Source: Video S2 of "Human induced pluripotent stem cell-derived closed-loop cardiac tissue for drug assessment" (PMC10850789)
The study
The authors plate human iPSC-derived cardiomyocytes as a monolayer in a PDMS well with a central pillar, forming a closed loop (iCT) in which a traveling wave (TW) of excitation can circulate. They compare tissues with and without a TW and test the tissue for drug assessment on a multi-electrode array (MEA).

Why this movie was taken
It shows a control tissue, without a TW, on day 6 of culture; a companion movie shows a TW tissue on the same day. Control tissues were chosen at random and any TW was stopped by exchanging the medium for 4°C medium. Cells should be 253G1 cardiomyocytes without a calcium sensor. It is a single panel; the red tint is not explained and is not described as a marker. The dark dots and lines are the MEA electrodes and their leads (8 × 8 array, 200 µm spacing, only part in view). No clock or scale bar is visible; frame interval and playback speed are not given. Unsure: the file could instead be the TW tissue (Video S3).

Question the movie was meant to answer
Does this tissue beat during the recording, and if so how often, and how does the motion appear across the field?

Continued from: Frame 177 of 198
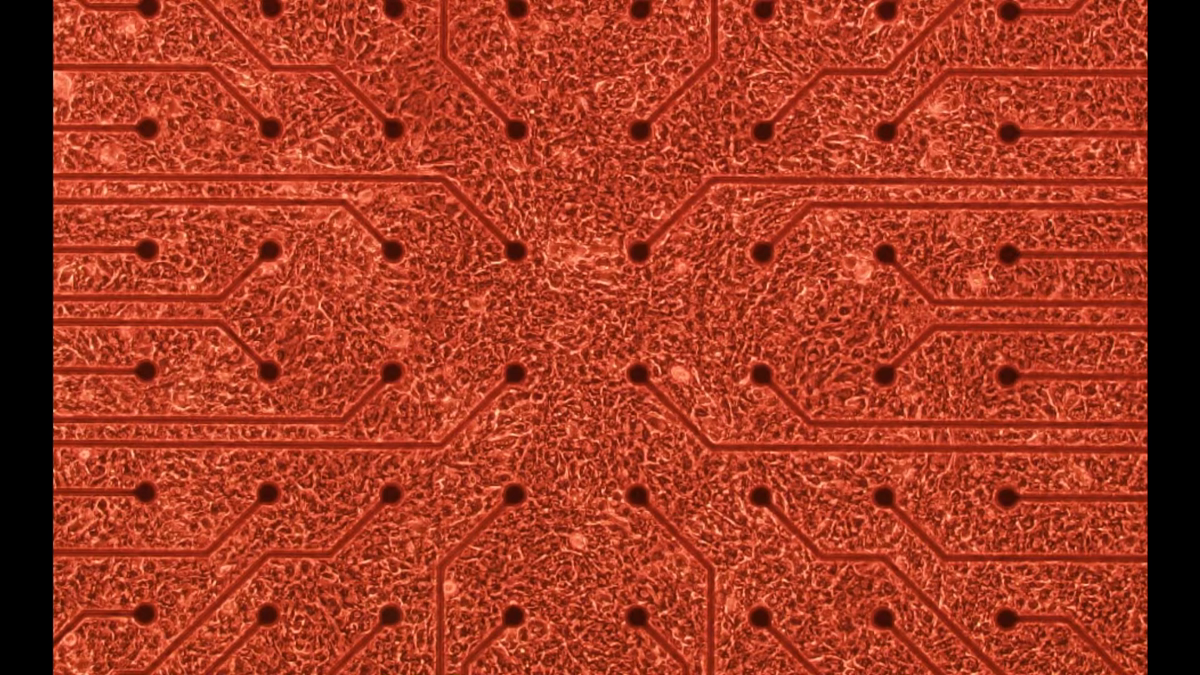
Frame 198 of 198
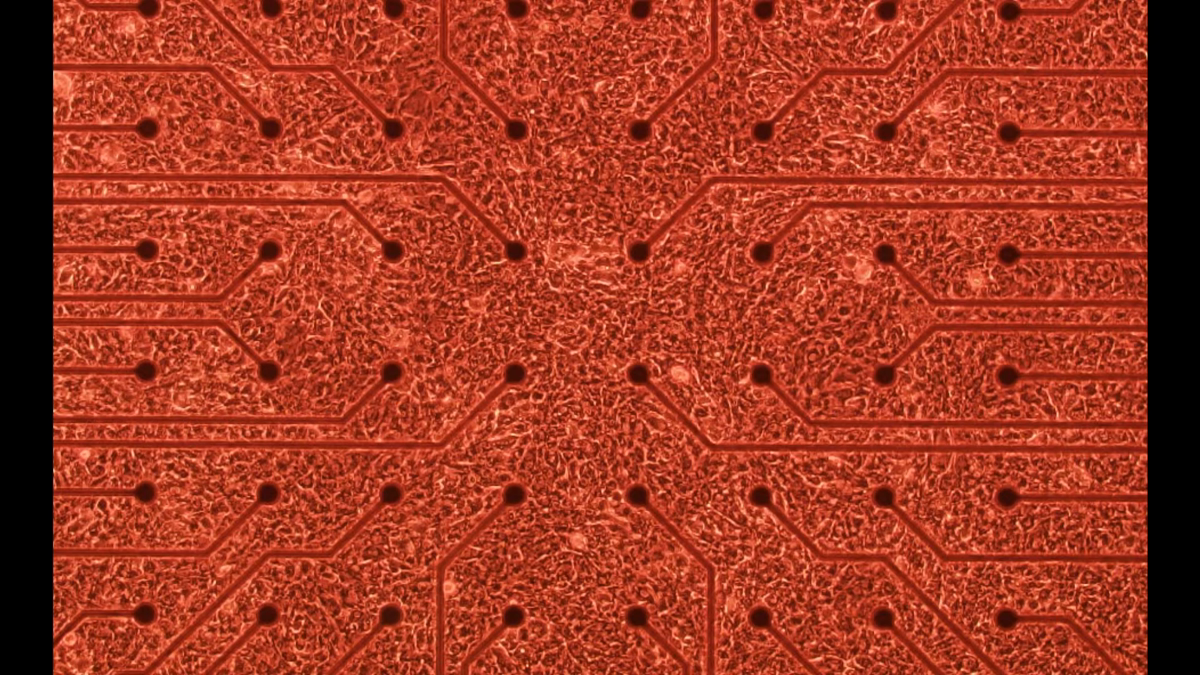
The cardiomyocyte sheet ends the recording in diastole after its third beat. From frame 177 to 198 the last fifth of displacement decays slowly to about 1% of the peak, and no new contraction starts; at the earlier spacing the next would be due only near frame 214.

The tissue therefore beat three times, starting at frames 20, 84 and 149, with full relaxation between beats. This fits a sheet without a circulating wave, driven by its own slow pacemaker: long rests, near-simultaneous contraction and a steady interval. It is not proof, because neither voltage nor the whole loop is in view. The matching layout after three contractions shows that adhesion and resting length are preserved. Electrode recordings could locate the pacemaker and show the direction of excitation, which the motion is too coarsely timed to reveal.

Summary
Human iPSC-derived cardiomyocytes form a confluent sheet over the electrodes and beat three times. In such cells generally, an action potential admits calcium, sarcoplasmic reticulum release amplifies it, myosin shortens the sarcomeres, and gap junctions carry excitation onward. This movie has no calcium or voltage sensor, so only the mechanical result is seen.

Contractions begin at frames 20, 84 and 149. In each, borders across the field leave rest together and near full displacement in about five frames, hold it with a slow sag for about 20 frames, recoil fast over about four frames, and creep back through a tail of roughly 20 to 25 frames to the same resting places. Movement is small, about 0.8 µm for most cells and about 3 µm at most near the lower left-hand edge, while the electrodes stay fixed. The three beats have nearly identical patterns, with no failed patches, fatigue or lasting contracture.

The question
The tissue beats, regularly. Intervals at half contraction are 64.2 and 64.9 frames, and contraction above half its size fills about 24 to 25 frames, a little under two-fifths of the cycle. With no frame interval, the rate in seconds is unknown; if playback is real time at 25 to 30 frames per second, it is about 23 to 28 beats per minute.

Motion starts nearly simultaneously over the 1.8 mm in view, without an ordered delay, so the origin and direction of excitation are not resolved. Locally it is a mosaic: cells within about 50 µm move together, patches beyond about 100 µm move independently, and net movement is near zero. Relaxation is ordered, with the left side about one to one and a half frames ahead of the right in every beat.

Long rests and synchronous starts fit a control without a traveling wave. The companion movie of a similar sheet supports this: that tissue moves every 15 frames without a true rest, and its rapid phase of motion crosses the field over about 1.4 frames. If both movies play at the same rate, it beats about four times faster. In earlier iPSC-cardiomyocyte rings, tissue without a wave beat at about 0.2 Hz and tissue with one wave at about 2.4 Hz on day 6 [PMC7070090].

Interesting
First, relaxation runs from left to right although contraction starts together. Regional differences in action potential length, calcium reuptake or load could explain this. The order is clear in all three beats, but its cause is a guess; combined voltage and calcium mapping with motion tracking would test it. In another iPSC-cardiomyocyte sheet, synchronous contraction was also followed by relaxation spreading from one region, there the centre [PMC7511828].

Second, each patch moves in the same direction every beat, and shortening areas adjoin stretched ones, with local area changes of roughly 3% either way that cancel over the field. Strand alignment, unequal force and anchoring could set this pattern. I am sure of the repetition, not of the cause; sarcomere staining with traction-force microscopy would test it.

Third, the pale, spread patch between the upper central electrodes moves nearly 2 µm in each beat. It could contract itself or be non-myocytes towed by neighbours. Its movement is clear and its identity is a guess; staining for troponin T and vimentin, with local calcium imaging, would decide.

